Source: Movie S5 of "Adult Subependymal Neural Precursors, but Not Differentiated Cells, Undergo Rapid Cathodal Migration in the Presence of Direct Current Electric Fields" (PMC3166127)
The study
The authors grow neural precursor cells from the subependyma of adult CD1 mouse forebrain as neurospheres, plate them in Matrigel-coated chambers, apply a direct current electric field (EF) and track single cells by time-lapse imaging.

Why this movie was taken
It tests what undifferentiated precursors do when the field direction is abruptly reversed. Neurospheres were plated for 17-20 h with EGF, bFGF and heparin, which keep the cells undifferentiated. One panel, unlabelled cells in transmitted light, no fluorescent marker, 5x objective. The printed label reads EF On (250 mV/mm) at the start, with + (anode) left and - (cathode) right; the methods give reversal after 2.5 h. The last frame reads EF Off, which the caption does not mention, so the full field sequence is unsure; follow the printed labels. One image per minute; 1 s of video is 15 min. No clock or scale bar is visible in the first and last frames.

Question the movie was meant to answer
How do the cells move and look under each field state, and does anything change when the field is changed, and how soon?

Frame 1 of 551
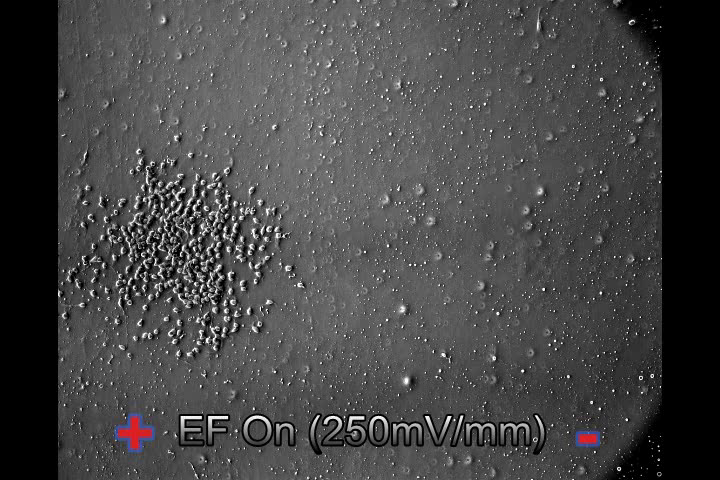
The system is a colony of adult mouse forebrain precursors, neural stem cells and their progenitor offspring, that has spread out of a plated neurosphere onto Matrigel. EGF and bFGF keep these cells undifferentiated, and the laminin-rich matrix gives their integrins something to grip. A migrating cell pushes actin-driven protrusions forward at one end and contracts and detaches at the other, so its direction depends on which end becomes the front. In other cell types, a direct current field can set that front, probably by redistributing charged membrane proteins or biasing receptor and PI3K signalling; 250 mV/mm amounts to only a few millivolts across a cell body. Reversing the field asks whether the cells keep reading this cue or hold on to a polarity already established.

At this starting point the label says the field is on, but the colony still has the form of a dispersed neurosphere: a crowded core with loose single cells on all sides. Most cells are compact and rounded, a few carry short or thin processes, and these share no obvious orientation. The colony lies toward the anode, with mostly cell-free matrix on its cathodal side. One frame cannot show movement, so any directional response remains to be seen.

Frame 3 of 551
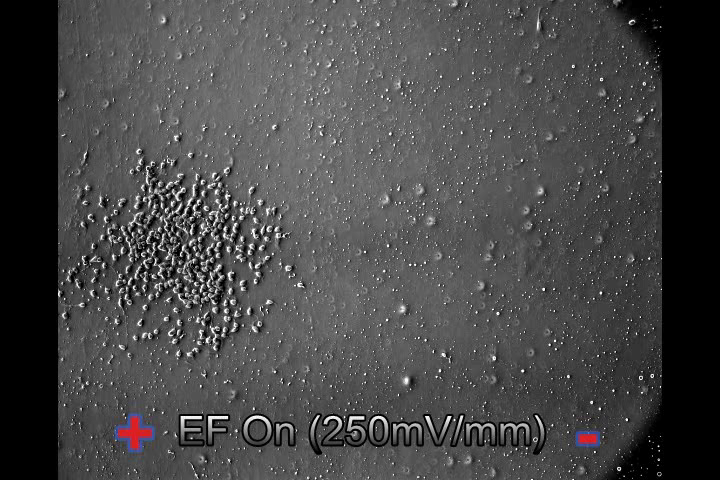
The precursors hold their places over this minute or so: the crowded core, the loose cells around it and the few thin processes at its edge all keep their arrangement, and no cell clearly advances toward either electrode. This is too short to judge a directional response. Unstimulated precursors of this kind make a net 0.2 micrometres or so per minute in other work (PMC4413998), and even a cell several times faster would cover only a fraction of its own diameter, barely detectable at this magnification.

The stillness does argue against the field simply dragging cells along, since electrophoretic force or fluid flow strong enough to move them should displace the rounded, loosely spread ones straight away. The cells are probably held by integrin adhesions to the matrix, so any later shift would have to come from their own motility. Early membrane or signalling asymmetry could already be forming, but unlabelled cells would not reveal it.

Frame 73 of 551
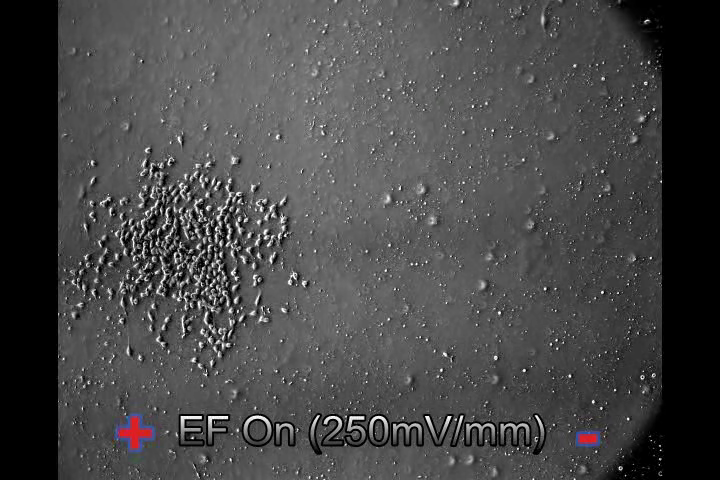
The precursors are changing from compact cells into polarised, crawling ones, and those that move already share a direction. Over these 43 or so minutes under the unchanged field, about four in five of the moving bodies head toward the cathode within the first ten minutes and nearly nine in ten afterwards, even allowing for a small shift of the whole view. The gains are still modest, about half a cell diameter on average and up to two for the freest cells, because speed builds more gradually than direction. Cells in the loose fringe also stretch into spindles, noticeable by about 25 minutes, at a pace that fits actin and microtubule remodelling with new adhesions.

Some anodal-side cells shift the same way, which outward spreading would not produce. Others fan outward along the colony's flank, across the field line. On the anodal side a thin process, already present at the start, lengthens almost perpendicular to the field with a cell at its far end. The crowded core reshuffles but stays put, probably because neighbours contact and obstruct one another.

In the study's separate field-free movie a similar colony keeps crawling and remodelling without lasting shared drift, so the field probably sets the direction here, while the elongation need not depend on it.

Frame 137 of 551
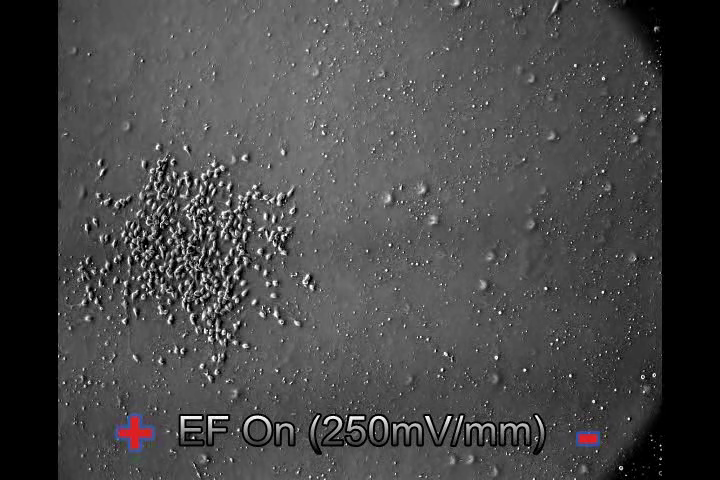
The precursors keep their cathodal bias under the original field and crawl a little faster. Nearly nine in ten of the moving bodies still head that way, and over these 39 or so minutes the average gain is over half a cell diameter, with the freest cells gaining about one and a half, while debris on the matrix barely shifts. The anodal stragglers also shift toward the colony rather than away, which simple outward spreading would not produce, so this supports field-guided crawling. The gain builds gradually, as expected if each cell repeatedly extends, grips and releases.

The core also loosens, with more individual ovoid cells and gaps opening between them, probably as cell-cell contacts weaken. Guidance remains incomplete: many cells lie across or oblique to the field, and some at the lower tip still edge outward across it. Crowding and existing polarity probably compete with the electrical cue. The long process on the anodal side stays faintly visible, while the cell at its far end begins to shift toward the cathode and bends the end of the process with it.

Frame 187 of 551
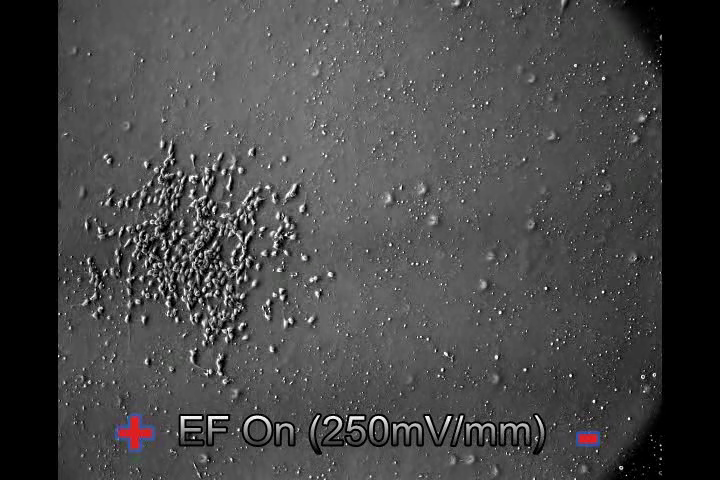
The precursors keep creeping toward the cathode, and the colony now breaks into strands and small groups instead of advancing as a sheet. Over these 30 minutes the foremost single cell gains about three cell diameters, other leading cells about one to two, and a cluster ahead of the core separates into individuals, while the anodal stragglers move less. The shift is gradual, with no pause or turn, and the printed polarity is unchanged not quite two hours into the movie.

Bare gaps widen between the core and its cathodal fringe as cells line up end to end, and a few at the lower tip gather into short chains. Such strands probably reflect a balance between cell-cell adhesion and traction on the matrix. Many spindles and thin processes still lie across or oblique to the field, so body axis is a poor guide to direction of travel for these cells. The cell at the far end of the long anodal process leaves toward the cathode, and the process stays behind as a faint thread, possibly a trailing or anchored extension of the spindle above.

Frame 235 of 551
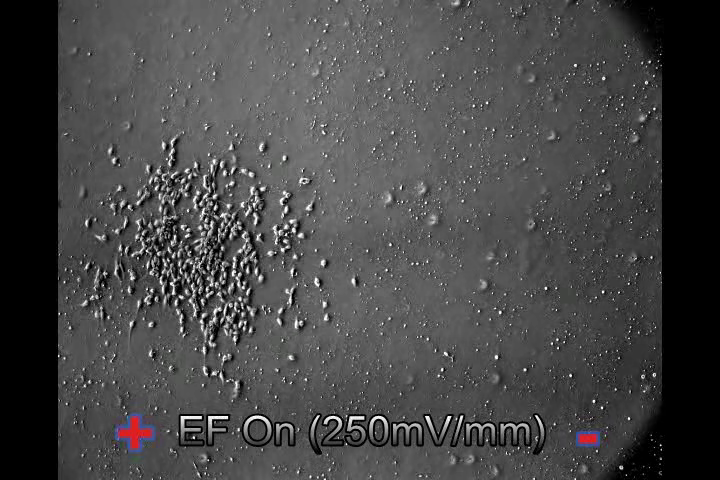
The precursors keep moving toward the cathode, with isolated cells outpacing those held in groups. The leading cell gains about three cell diameters over these 28 or so minutes at a fairly steady creep, and several single cells behind it gain about one. In contrast, the small cluster ahead of the core gathers into a tighter knot and barely advances, probably because its cells pull on one another and crowd each other's protrusions.

On the anodal side, the upper strand draws in toward the core while the outermost stragglers largely stay put, so responsiveness clearly varies between cells. The lower-tip chain still extends outward, mainly across the field. One spindle near the cathodal front rounds up late, perhaps through loss of adhesion or entry into mitosis; no division is visible.

The long anodal process is clearer again, attached to a spindle cell. The printed polarity is unchanged, and no collective turn suggests a reversal yet.

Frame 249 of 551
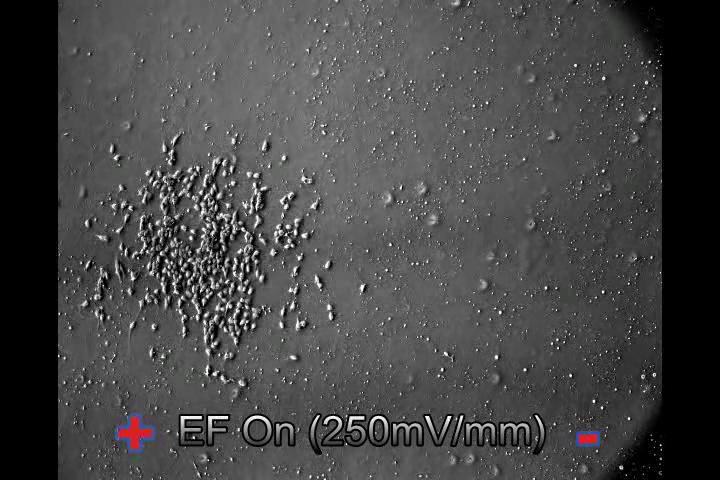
The precursors continue their slow, field-guided crawl toward the cathode, with no sign of a turn in these 8 or so minutes. The leading cell gains about one cell diameter, at least matching its earlier pace, and several singles behind it gain up to about half. The steady advance suggests that their cathode-facing fronts are being maintained or repeatedly renewed, rather than the response fading after almost two and a half hours.

The chain at the lower tip, which had been spreading mainly across the field, now swings its outer end toward the cathode while its base stays connected to the colony. Those cells are therefore probably not insensitive to the field; steering may be slower where neighbours hold them. The cluster ahead of the core barely advances and opens slightly, with individual bodies easier to distinguish, which hints that its contacts are loosening.

The outermost anodal cells and the core mostly hold position. The printed polarity is still unchanged, so reversal remains untested.

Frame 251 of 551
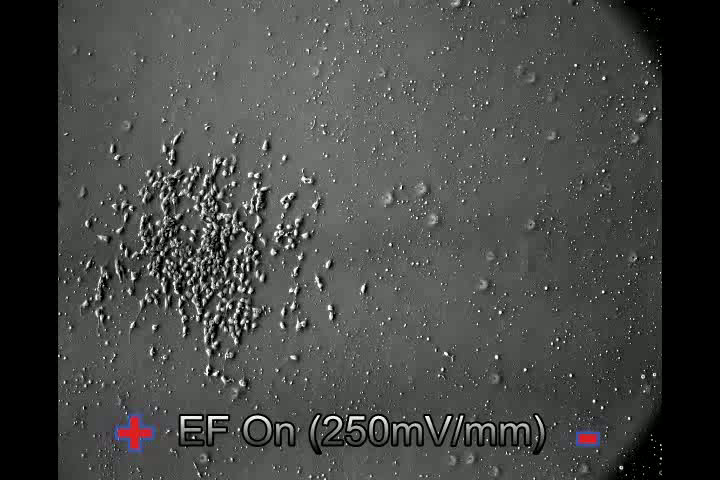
The precursors show no resolvable change over about one minute. The leading cell, the singles behind it, the loosened cluster and the lower-tip chain all keep their places to within a small fraction of a cell diameter. That fits their established pace: at roughly one cell diameter per ten minutes for the leader, a minute of extension, grip and release would hardly register at this magnification.

The cells also keep their shapes, with no synchronous rounding, retraction or turning, so nothing suggests that their adhesions or front-rear polarity have been disturbed. The far end of the long anodal process looks shorter, but fine detail is smoothed across this frame, so I would not call it retraction. The printed polarity is unchanged, and these positions remain a useful reference for judging any later response to reversal.

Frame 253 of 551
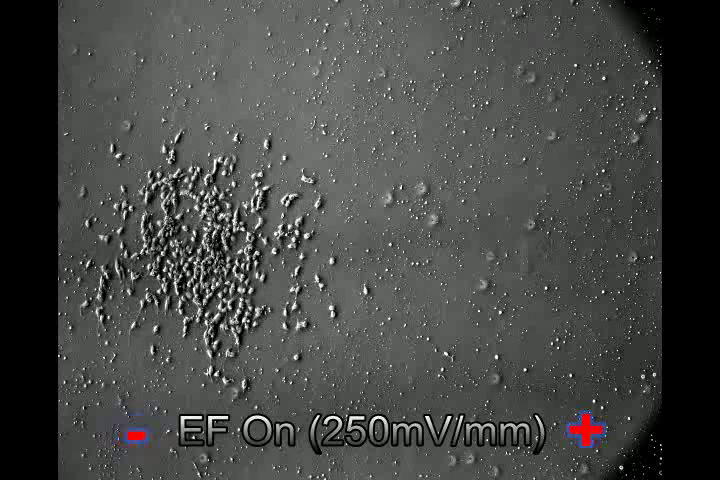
The precursors now face a reversed cue but have not yet responded to it. The printed polarity swaps, placing the cathode on the side the colony has been leaving, about 150 minutes in, which matches the 2.5 h given in the methods. Several single cells at the former cathodal front, including the leader, still sit a fraction of a cell diameter further along their old path, while debris stays fixed. Part of that small step may be delayed image updating, since the preceding frames were smoothed.

No cell visibly turns, rounds up or retracts, and the core, loosened cluster and lower-tip chain keep their form. The absence of an immediate backward jump again argues against passive dragging by the field. Any turn will probably require the cells to dismantle established fronts and build new protrusions and adhesions on the opposite side. Membrane or signalling asymmetry could already be shifting, but unlabelled cells cannot show it.

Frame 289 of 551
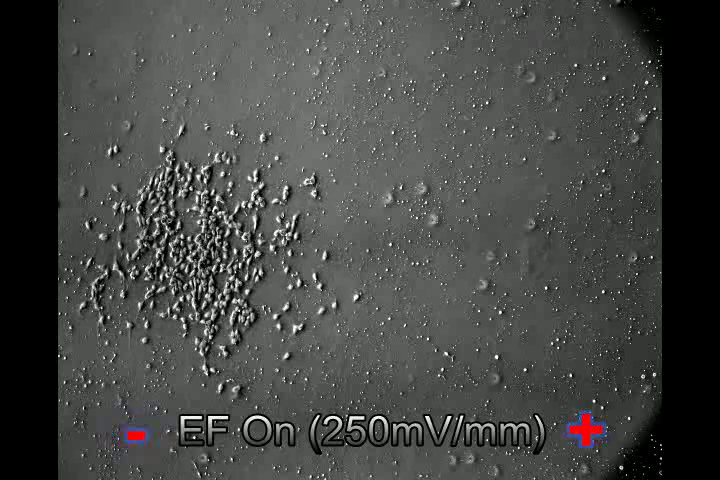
The precursors now read the reversed cue and turn toward the new cathode. The leading cell creeps a little further along its old path for about 5 minutes, then backtracks steadily and, some 20 minutes after the switch, finishes just over one cell diameter behind its position then. The colony turns with it: cells that had been moving toward the old cathode reach their turning point typically about 4 minutes after the switch, and by 10 minutes nine in ten of the moving bodies head for the new one, while debris stays fixed. Because the same cells change course, ordinary spreading or a fixed matrix gradient cannot easily explain the earlier bias.

The short lag suggests that polarity is continually renewed by the field: old protrusions probably lose support as Rac- and PI3K-type signalling rebuilds a front at the opposite end, though neither is visible here. Whether each cell swings round or swaps ends is unresolved.

The response is uneven. The cluster ahead of the core moves little, while cells along the core's newly cathode-facing upper flank become spindles and crowd into the gap there. The outermost chain nearest the new cathode bunches but barely advances, and the lower-tip chain breaks, freeing its outer cells.

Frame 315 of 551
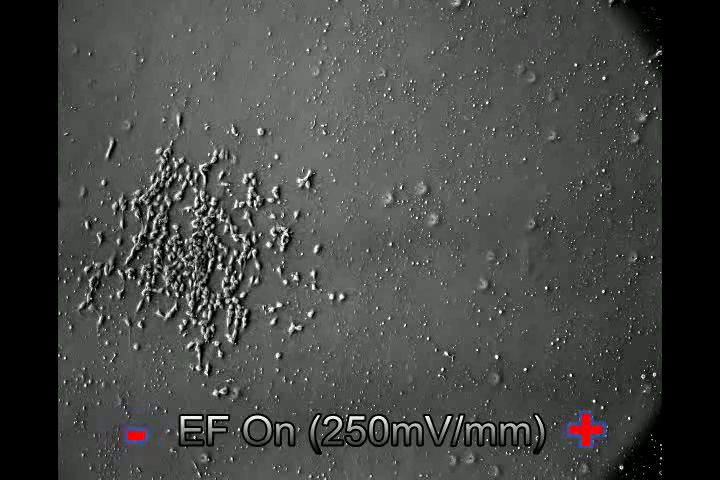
The precursors are now steadily crawling back toward the new cathode, and the core is breaking up into separate strands. The former leader retreats without an obvious pause, gaining nearly two cell diameters over these 16 or so minutes, a pace similar to its original advance. Several other single cells on that trailing side, and those beyond the lower tip, gain roughly half to one. Reversal has therefore redirected the motility rather than merely stopping it.

Gaps widen between the core's cathode-facing flank and its central column, probably because freer edge cells pull away from neighbours still held by contacts. Many strands lie steeply across the field, so elongation still does not show travel direction. The trailing cluster instead tightens into a spiky rosette and shifts only slightly, perhaps as adhesion and opposing tractions outweigh the cue.

On the cathodal side, the outermost chain loosens and edges forward, and a compact pair or paired-looking cell near the upper flank becomes a long spindle with little net advance.

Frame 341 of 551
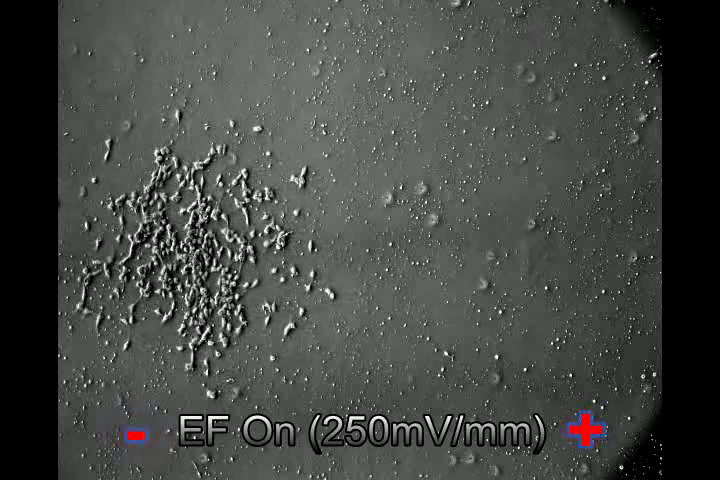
The precursors keep crawling toward the new cathode almost an hour after the switch, so the reversed guidance is lasting. The former leader gains roughly one to one and a half cell diameters in 16 or so minutes, and cells at and just beyond the lower tip shift a similar distance. Other singles on the trailing side gain half to one. This steady pace suggests that the field keeps biasing the renewal of protrusions on that side.

Cells in contact respond more variably. The spiky rosette barely moves, but a small cluster above it shifts by over half a diameter while staying together, so grouping does not itself block guidance. Two neighbouring strands on the core's anodal flank shorten into a beaded clump, probably as contractile cells pull on shared contacts. On the opposite flank, cells link into a longer, steeply oblique strand, while the outermost cathodal chain straightens across the field and advances little. Adhesion and traction between neighbours probably shape these strands more than the field does.

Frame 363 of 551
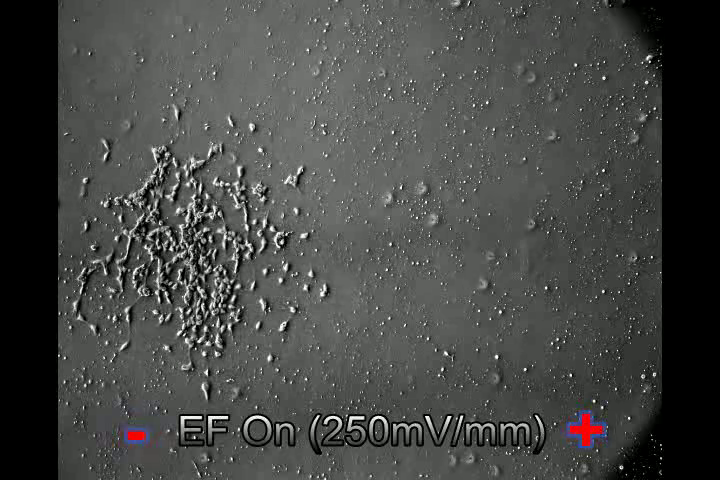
The precursors keep crawling toward the new cathode a little over an hour after the switch, with no sign that the reversed guidance is fading. The former leader gains roughly one cell diameter in 13 or so minutes, close to its earlier pace, and several trailing singles gain half to one. A spiky cell or pair among them becomes compact as it advances, probably by withdrawing competing protrusions.

Cells held by contacts mainly remodel. The rosette ahead of the old core still barely moves, while the small cluster above it shifts more than half a diameter as a unit. On the cathode-facing flank, separate cells join into a more continuous beaded strand, and lower down a spindle remains tied to a small cell group by a long, thin process running steeply across the field. An isolated cell beyond the lower tip also stretches across the field yet drifts cathodally. For such cells the cue biases displacement without forcing body alignment; tension and adhesion probably set those shapes.

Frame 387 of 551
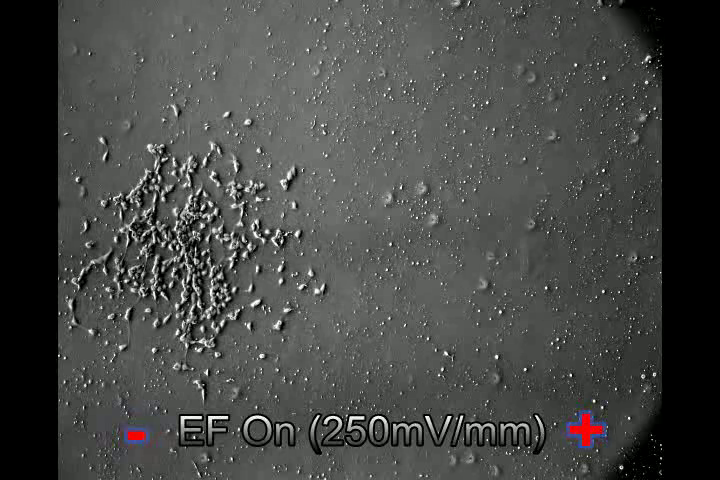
The precursors go on crawling toward the new cathode about 80 minutes after the switch, so the reversed cue still guides them. Several trailing singles gain roughly half to one cell diameter in 14 or so minutes; the furthest advances about half. Across the whole colony the drift is at least as strong as before, with more than nine in ten of the moving bodies going that way. The isolated cell beyond the lower tip also drifts that way while stretched across the field.

Cells in contact are becoming more mobile. The rosette ahead of the old core loosens and joins neighbours in a short row along the field, while a single behind it closes in. A spiky group above draws into a compact, oblique body as it advances, probably by withdrawing competing protrusions. The outermost cathodal chain, previously sluggish, shifts by over half a diameter while remaining connected.

The strand on the core's anodal flank shortens late and separates from cells below, probably as tension breaks a weak contact. The central column meanwhile forms strands lying mostly across the field, so neighbour adhesion still shapes cells that the field steers.

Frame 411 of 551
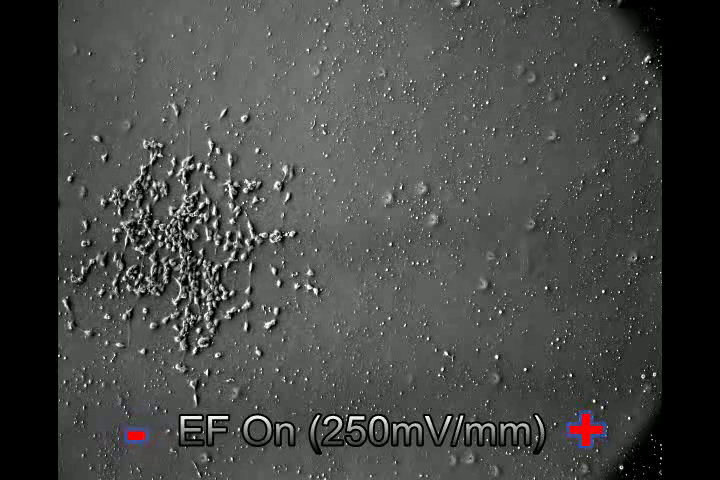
The precursors keep crawling toward the new cathode about 95 minutes after the switch, so this response has now lasted well beyond the brief turning phase. Two single cells on the trailing side near the lower tip gain more than one cell diameter in these 14 or so minutes, while the furthest trailing cell gains only about half. The isolated cell beyond the tip moves nearly a diameter while still stretched across the field.

Some contacts are now giving way. The outermost cathodal chain, which had just shifted while connected, separates into short pieces that continue cathodally, probably because unequal traction exceeds adhesion at its weakest links. By contrast, the row ahead of the old core straightens along the field and shifts roughly half a diameter, so connected cells can also travel.

The central column loses some of its parallel strands and becomes more clumped, while a spindle lengthens across the field between two anodal-flank groups. Neighbour tension is probably still shaping these cells more than the cue does.

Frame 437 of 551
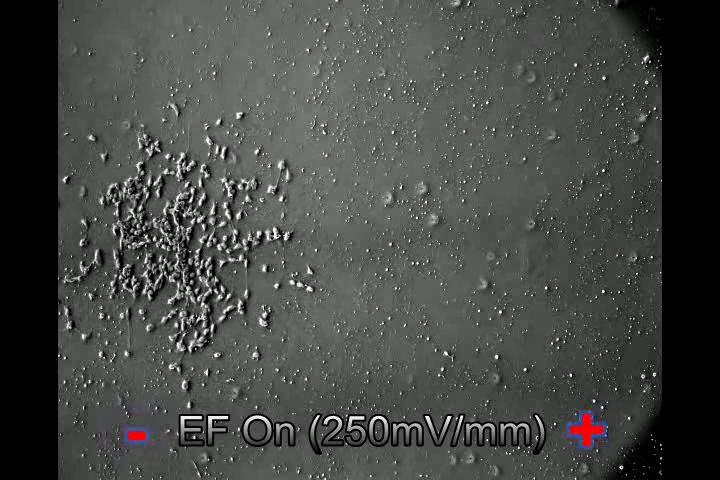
The precursors keep crawling toward the new cathode almost two hours after the switch, and more of the core now takes part. Over these 16 or so minutes, clumps on its cathode-facing flank shift by roughly half to one cell diameter, comparable with many trailing singles, while debris stays fixed. The central column narrows as gaps open beside it, probably because freer edge cells pull away from those still anchored by neighbours.

The furthest trailing cells and the row ahead of the old core each gain somewhat over half a diameter. The stretched cell beyond the lower tip gains about one as its main body rounds; the far part draws into a small separate body, joined for a while by a thread that then fades, so this may be a pair of cells pulling apart or one cell nearly dividing its mass along a thin neck.

Other cells stay tethered across the field. A thin process lengthens below the core's cathodal flank, another joins two anodal-flank bodies, and a third forms between two trailing cells at the upper flank as they separate. Such threads probably persist where adhesion or cell contacts hold while the cell bodies move on, so guidance and tethering act together.

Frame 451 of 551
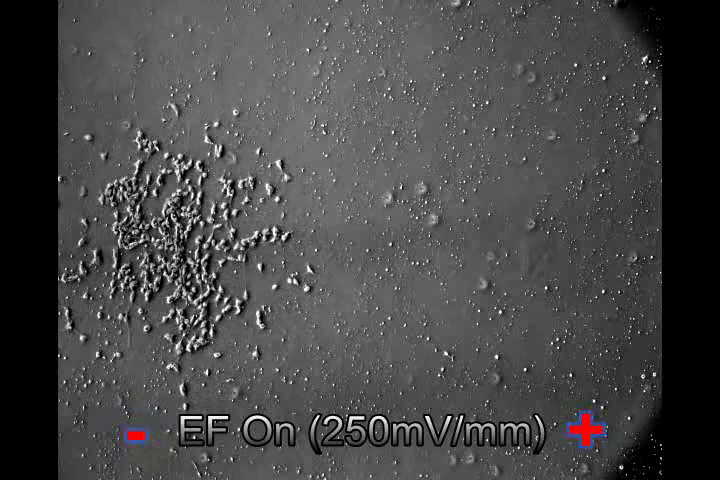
The precursors continue their slow crawl toward the new cathode. Over these 8 or so minutes several freer cells, including singles at the upper edge, gain about half a cell diameter, in line with their earlier pace. The row ahead of the old core advances only slightly and the furthest trailing group barely at all, so the cells still differ in how promptly they renew a cathode-facing front or release their rear adhesions.

Tethers are changing too. The fine link between the two separating cells at the upper trailing flank fades from view while the upper cell becomes a short body tapering toward another close neighbour, probably because the old process retracts or its attachment gives way. The long anodal-flank thread remains but looks fainter. Beyond the lower tip, the main body lengthens across the field again toward the small body it had drawn apart from, which moves cathodally with it; its rounding was therefore probably one phase of an extend-and-contract cycle. The polarity is unchanged, and the core mostly rearranges internally.

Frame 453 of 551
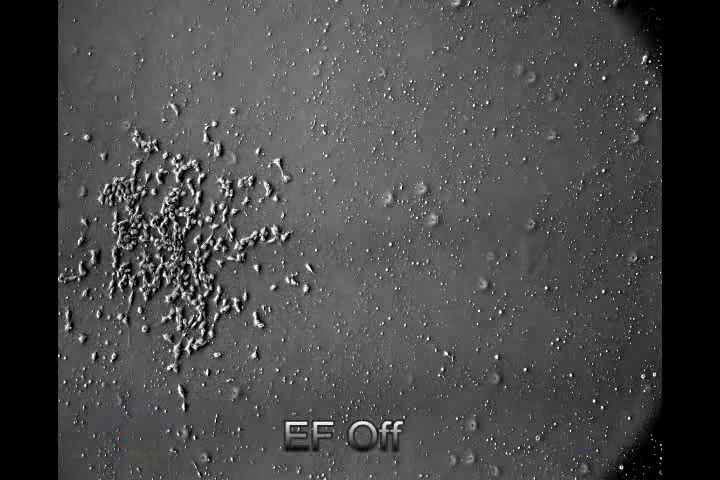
The precursors have just lost their directional cue but do not yet behave differently. The label changes to EF Off, about two hours after the reversal. Over this minute or so the freer cells at the upper edge sit only a fraction of a diameter further along their cathodal path, while the trailing singles and the row ahead of the old core hold their places. The small step and the sharper outlines of the core cells appear together, as they did at the reversal, so they are probably delayed image updating rather than a burst of movement or rounding.

No cell visibly recoils, detaches or collapses its processes, so adhesion and shape do not depend on the field from minute to minute. This begins the field-free comparison missing so far. If the field mainly steers, cells should keep extending and crawling but lose their shared direction; if it also drives motility, they should slow. Persisting fronts could carry them onward briefly.

